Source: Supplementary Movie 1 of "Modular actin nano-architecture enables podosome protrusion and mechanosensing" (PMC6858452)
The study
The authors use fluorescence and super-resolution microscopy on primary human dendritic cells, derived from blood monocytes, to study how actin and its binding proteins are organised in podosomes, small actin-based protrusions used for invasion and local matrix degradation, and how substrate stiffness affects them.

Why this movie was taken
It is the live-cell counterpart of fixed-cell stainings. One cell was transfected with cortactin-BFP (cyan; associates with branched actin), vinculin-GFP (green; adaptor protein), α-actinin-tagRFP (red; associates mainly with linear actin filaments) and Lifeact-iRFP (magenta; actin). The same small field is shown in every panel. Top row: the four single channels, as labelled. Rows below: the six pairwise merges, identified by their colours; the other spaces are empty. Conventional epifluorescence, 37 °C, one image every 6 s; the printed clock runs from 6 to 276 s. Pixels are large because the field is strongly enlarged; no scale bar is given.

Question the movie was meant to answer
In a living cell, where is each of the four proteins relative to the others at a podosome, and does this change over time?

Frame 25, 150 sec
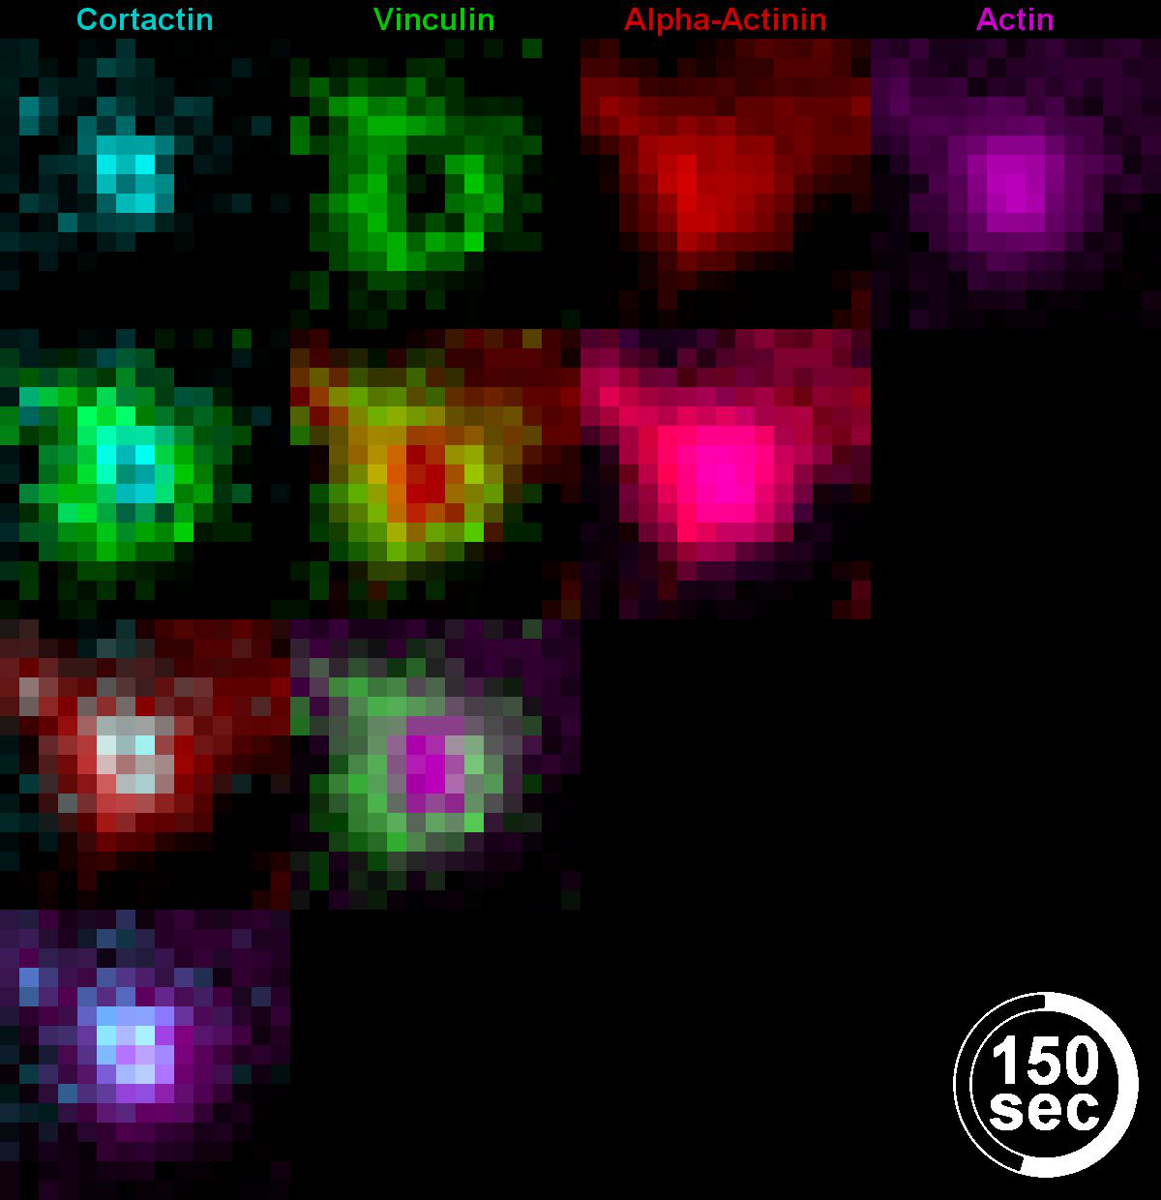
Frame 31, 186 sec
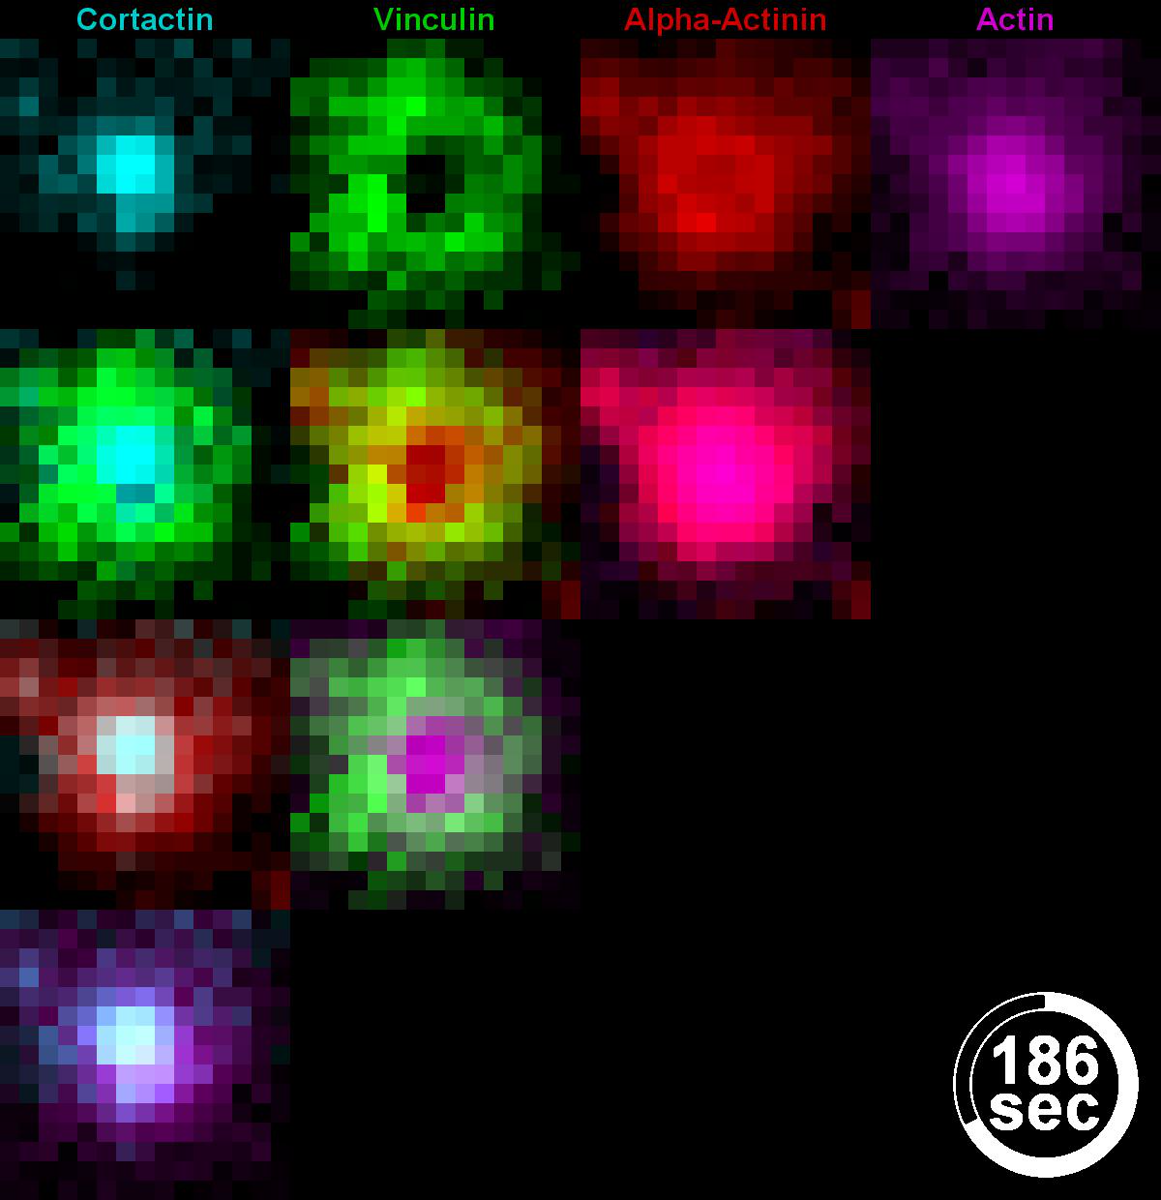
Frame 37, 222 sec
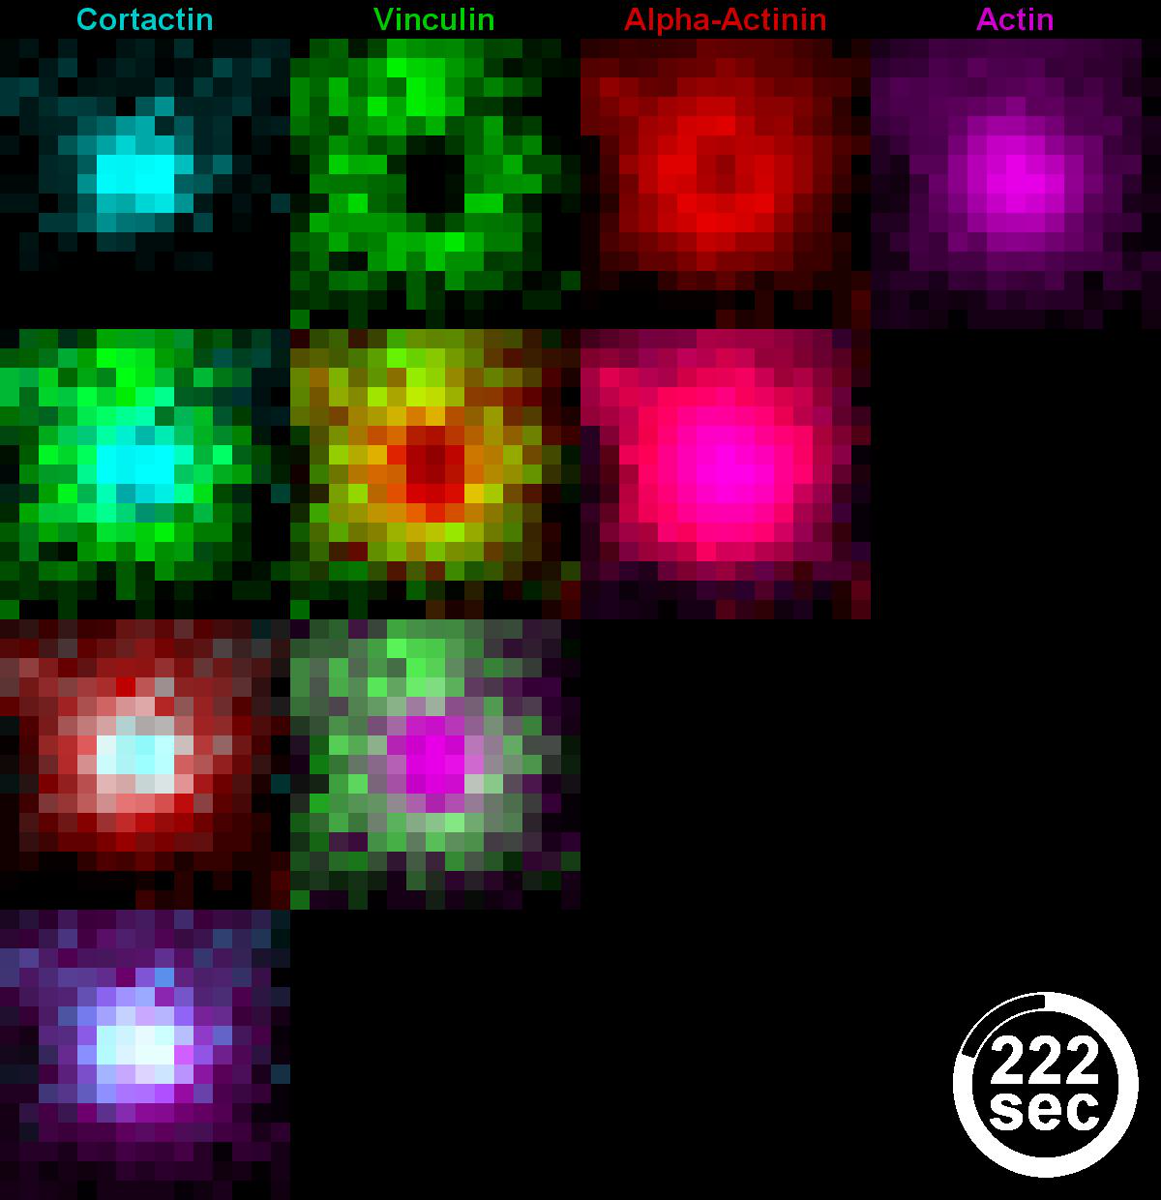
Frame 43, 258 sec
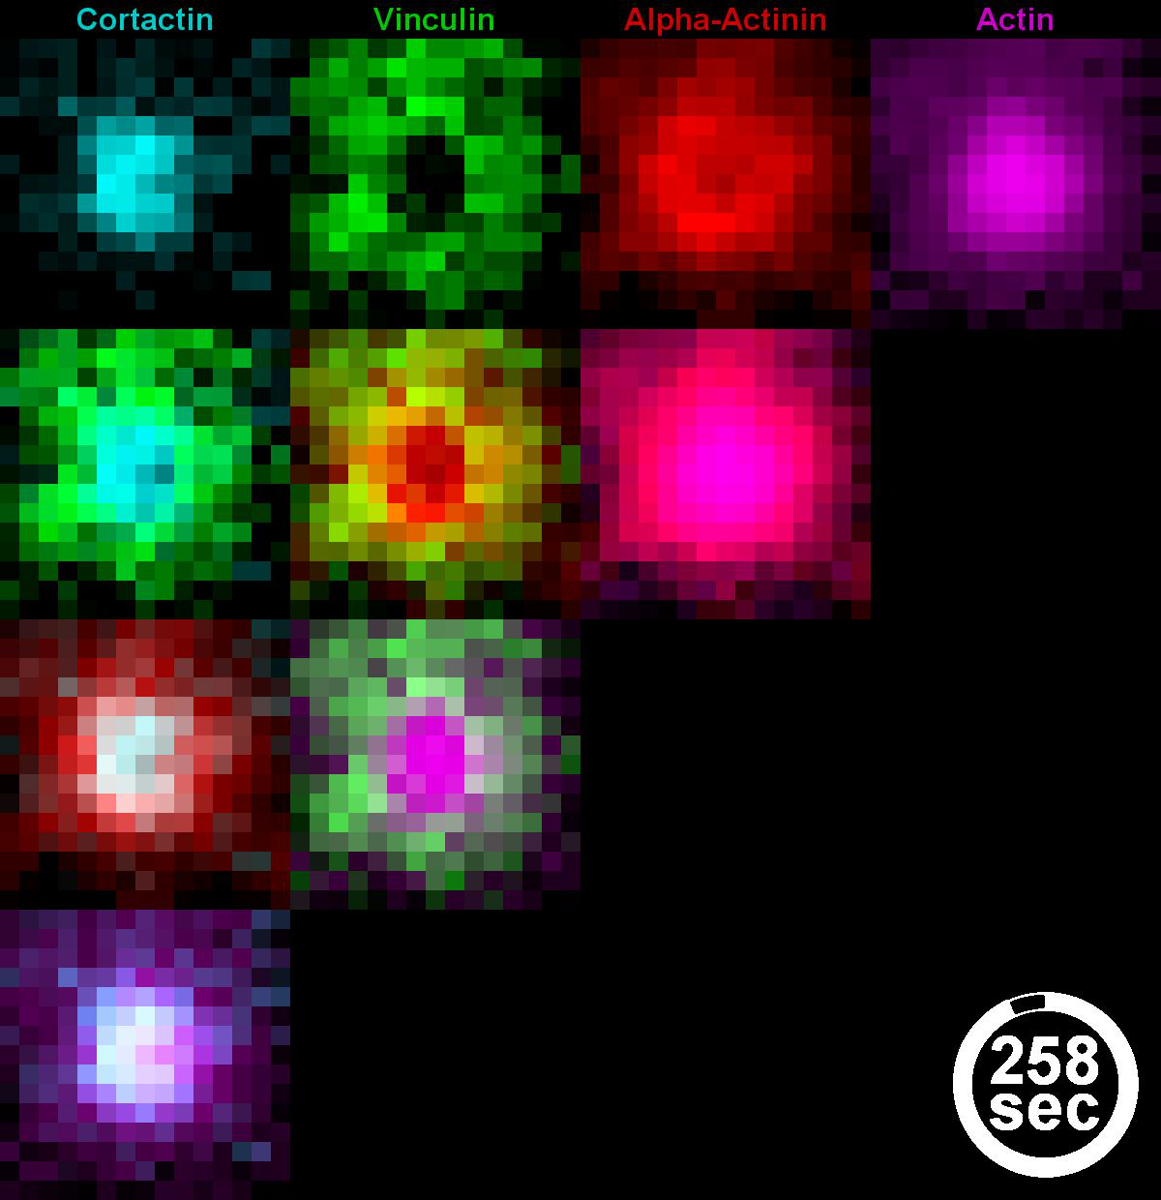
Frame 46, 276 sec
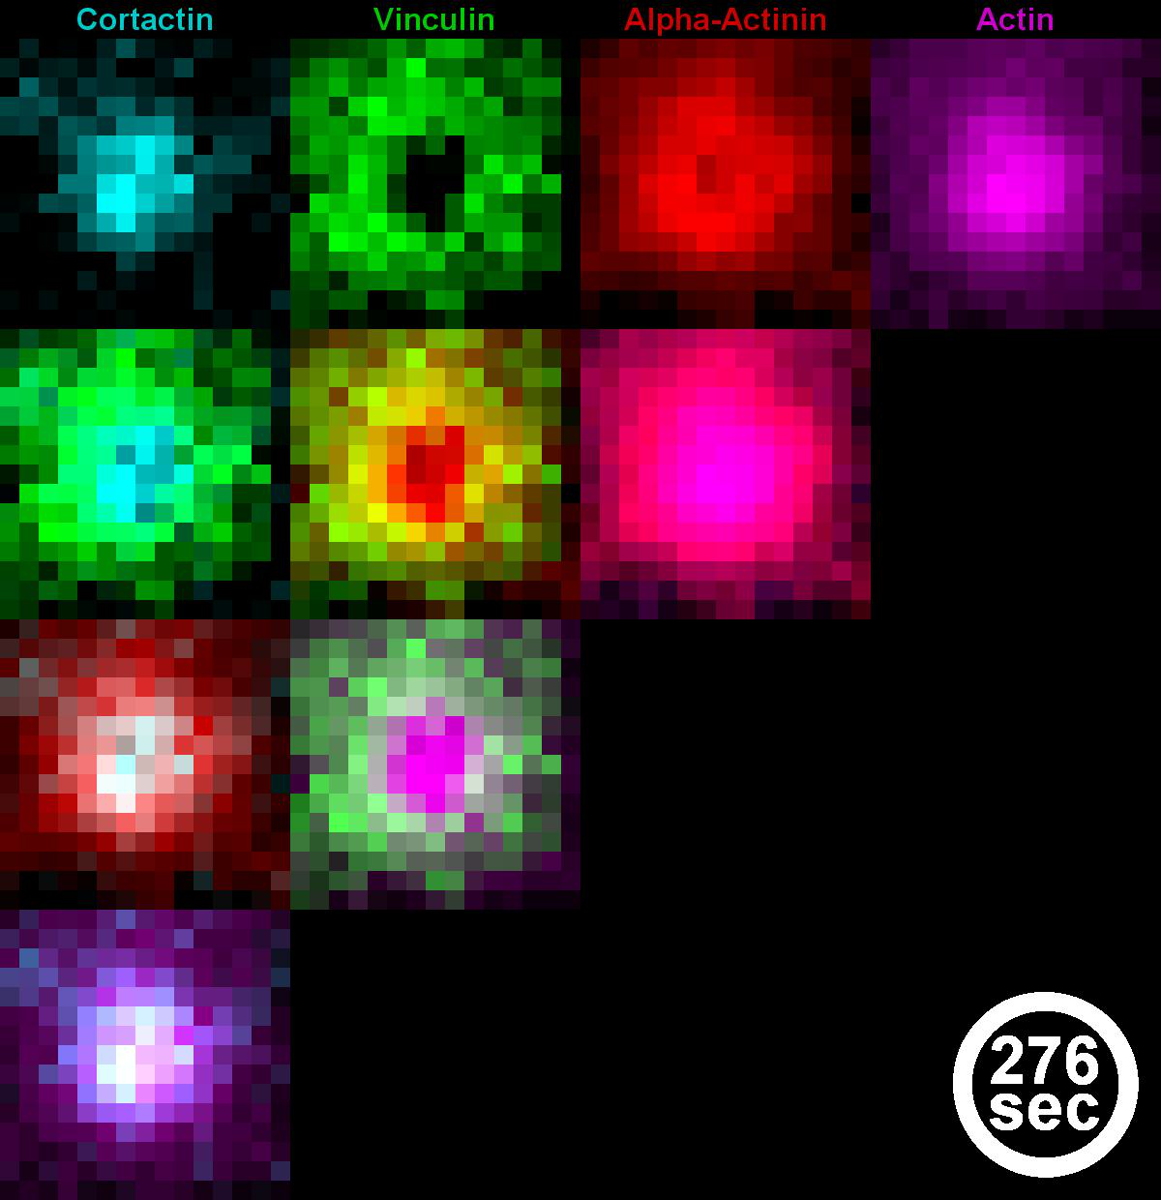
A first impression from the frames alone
The podosome core splits late: alpha-actinin becomes a shell around a cortactin-rich centre through addition outside the centre, not loss from it. Seen: alpha-actinin first covers the whole core. It levels off at the centre from about 162 s and keeps rising around it. A small central dip appears from about 192 s and is deepest at about 216-246 s, inside the actin maximum, the cortactin spot and the vinculin hole. Actin does not dip there. The dip opens well over a minute after cortactin and actin form a distinct core. Known: cortactin associates with branched actin and alpha-actinin mainly with linear filaments. Inference: one actin core matures into two filament modules, a branched centre and a linear-filament shell. The dense branched centre may refuse newly added alpha-actinin-linked filaments while older ones stay, or blur from a cap above the core may supply the residual central signal. The background asks where the proteins are but does not predict that this zone appears later than the vinculin ring.

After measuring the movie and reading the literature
Podosome core gains an α-actinin shell late
In the one newly forming podosome filmed, α-actinin first fills the actin core and, about two minutes after the core is visible, looks like a shell around a slightly dimmer centre because signal keeps rising around the centre while the centre stalls; the source paper prints this sequence without discussing its timing, and growth of a tiny shell past the microscope's resolution could explain most of it.

What could not be tested comes first: there is one podosome, no second birth, no depth information, no FRAP and no Arp2/3 block. The 'branched centre refuses α-actinin' mechanism is therefore untested.

A podosome's actin core has a branched centre, where cortactin sits, and a shell of linear filaments cross-linked by α-actinin. The first reader proposed that the shell appears late, by addition around a centre that stops gaining α-actinin.

The observation holds for 1 of 1 podosomes. α-Actinin is brightest at or near the centre until about 130 s, flat at about 156-180 s, and dimmer at the centre in 16 of 16 frames from 186 s (centre/shell 2.81 at 60 s, 0.82 at 222 s). From 168 to 252 s the centre is level (2.5±2.7 grey levels/min) while the shell climbs (29.3±2.3). Actin keeps its central peak, and the vinculin hole is visible from about 102 s. The dip is not clipping, surrounds the centre in all eight sectors, lies within about 0.6 pixel of the cortactin and actin centroids and exceeds a flat-top noise null. But it is only 3-18% deep, a stricter bootstrap touches 1 before 234 s, it partly fills by 276 s, and α-actinin and cortactin are not anticorrelated pixel by pixel (0.06).

The interpretation is weaker. The whole structure enlarges as the dip appears. Shrinking and blurring the late, hollow profile predicts centre/shell 1.17-1.28 at 114-132 s, where 1.37 is seen, and 1.07-1.12 at 138-156 s, where 1.12 is seen. An always-hollow dome crossing the resolution limit thus explains roughly 55-80% of the change. It falls short at the earliest time, and the vinculin hole was already resolved then, so some real early filling, or a blurred dome apex, remains possible. Bleed-through from vinculin is unlikely, though black-clipping limits that check.

No other opened movie carries α-actinin (0 of 2). In the source paper's cluster still most α-actinin spots look filled or merged, so generality is unsupported.

The paper reports the end state in text and Fig. 1. Supplementary Fig. 2b prints this same podosome at 60-s steps, α-actinin going from filled to ringed, without comment on timing in the passages found. Opened papers describe α-actinin caps or distributions, with no birth sequence in the passages read. What is left as new is the measured order. Many births in live 3D super-resolution, testing the ratio against core size rather than age, would decide.

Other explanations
1. True maturation: α-actinin is first through the whole core and later added only peripherally (about 25%). For: stalled centre with rising shell; the unexplained excess at 114-132 s. Against: n = 1; net fluorescence cannot separate addition from turnover; growth reproduces most of it; late α-actinin/cortactin pixel correlation is only 0.06. 'Refusal' by a dense branched centre is untested.
2. Axial effect: the core gets taller and the α-actinin apex leaves focus, so the centre stalls (about 10%; also a component of the lead). For: published dome/cap. Against: no z data; the late centre recovery could be focus or oscillation.
3. GFP bleed-through printing the vinculin ring into red (<5%). k of 0.2-0.3 would erase the dip, and late α-actinin/vinculin pixel correlation is +0.23. Against: in every epoch some smoothed vinculin-positive pixels (40-80) have red/vinculin 0-0.11 (black-clipping weakens this bound); filters 546/12 and 605/75; vinculin shell is already flat after 168 s while the red dip develops.
4. Saturation, noise, repeated frames (<2%): checks.

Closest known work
Nearest: PMC6858452 (source, opened): same α-actinin shell around a cortactin/WASP/Arp3 core, and the same podosome in Suppl. Fig. 2b. Left as new: only the stated and measured timing.
PMC9329332 (opened): 3D-SIM α-actinin cap over phagocytic podosomes, cortactin in the core; no α-actinin birth sequence in passages read.
PMC9255968 (opened): osteoclast belts, cortactin within 250 nm of cores, α-actinin1 out to 500 nm; no late-split sequence found.
PMC5802837 (opened): LSP1 cap and sides of macrophage podosomes; not α-actinin timing.
PMC1779809, PMC8130409 (opened): osteoclast architecture; review of two-component cores; no α-actinin timing in passages searched.
PMC6113363, PMC5062568, PMC10202956: search hits only, not opened.

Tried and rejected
Display saturation and merge-copy agreement; repeated frames; flat-top noise null; off-centre control and sectors; bleed-through bound. Growth-only shrink-and-blur: first run mixed different centre/shell definitions; repeated like for like in a check, which made the shortfall at 114-132 s clearer. Dip-position test by local minimum failed (picked window corners) and was replaced by a deficit-weighted centroid. Counting rings in the cluster still failed: too blurred.

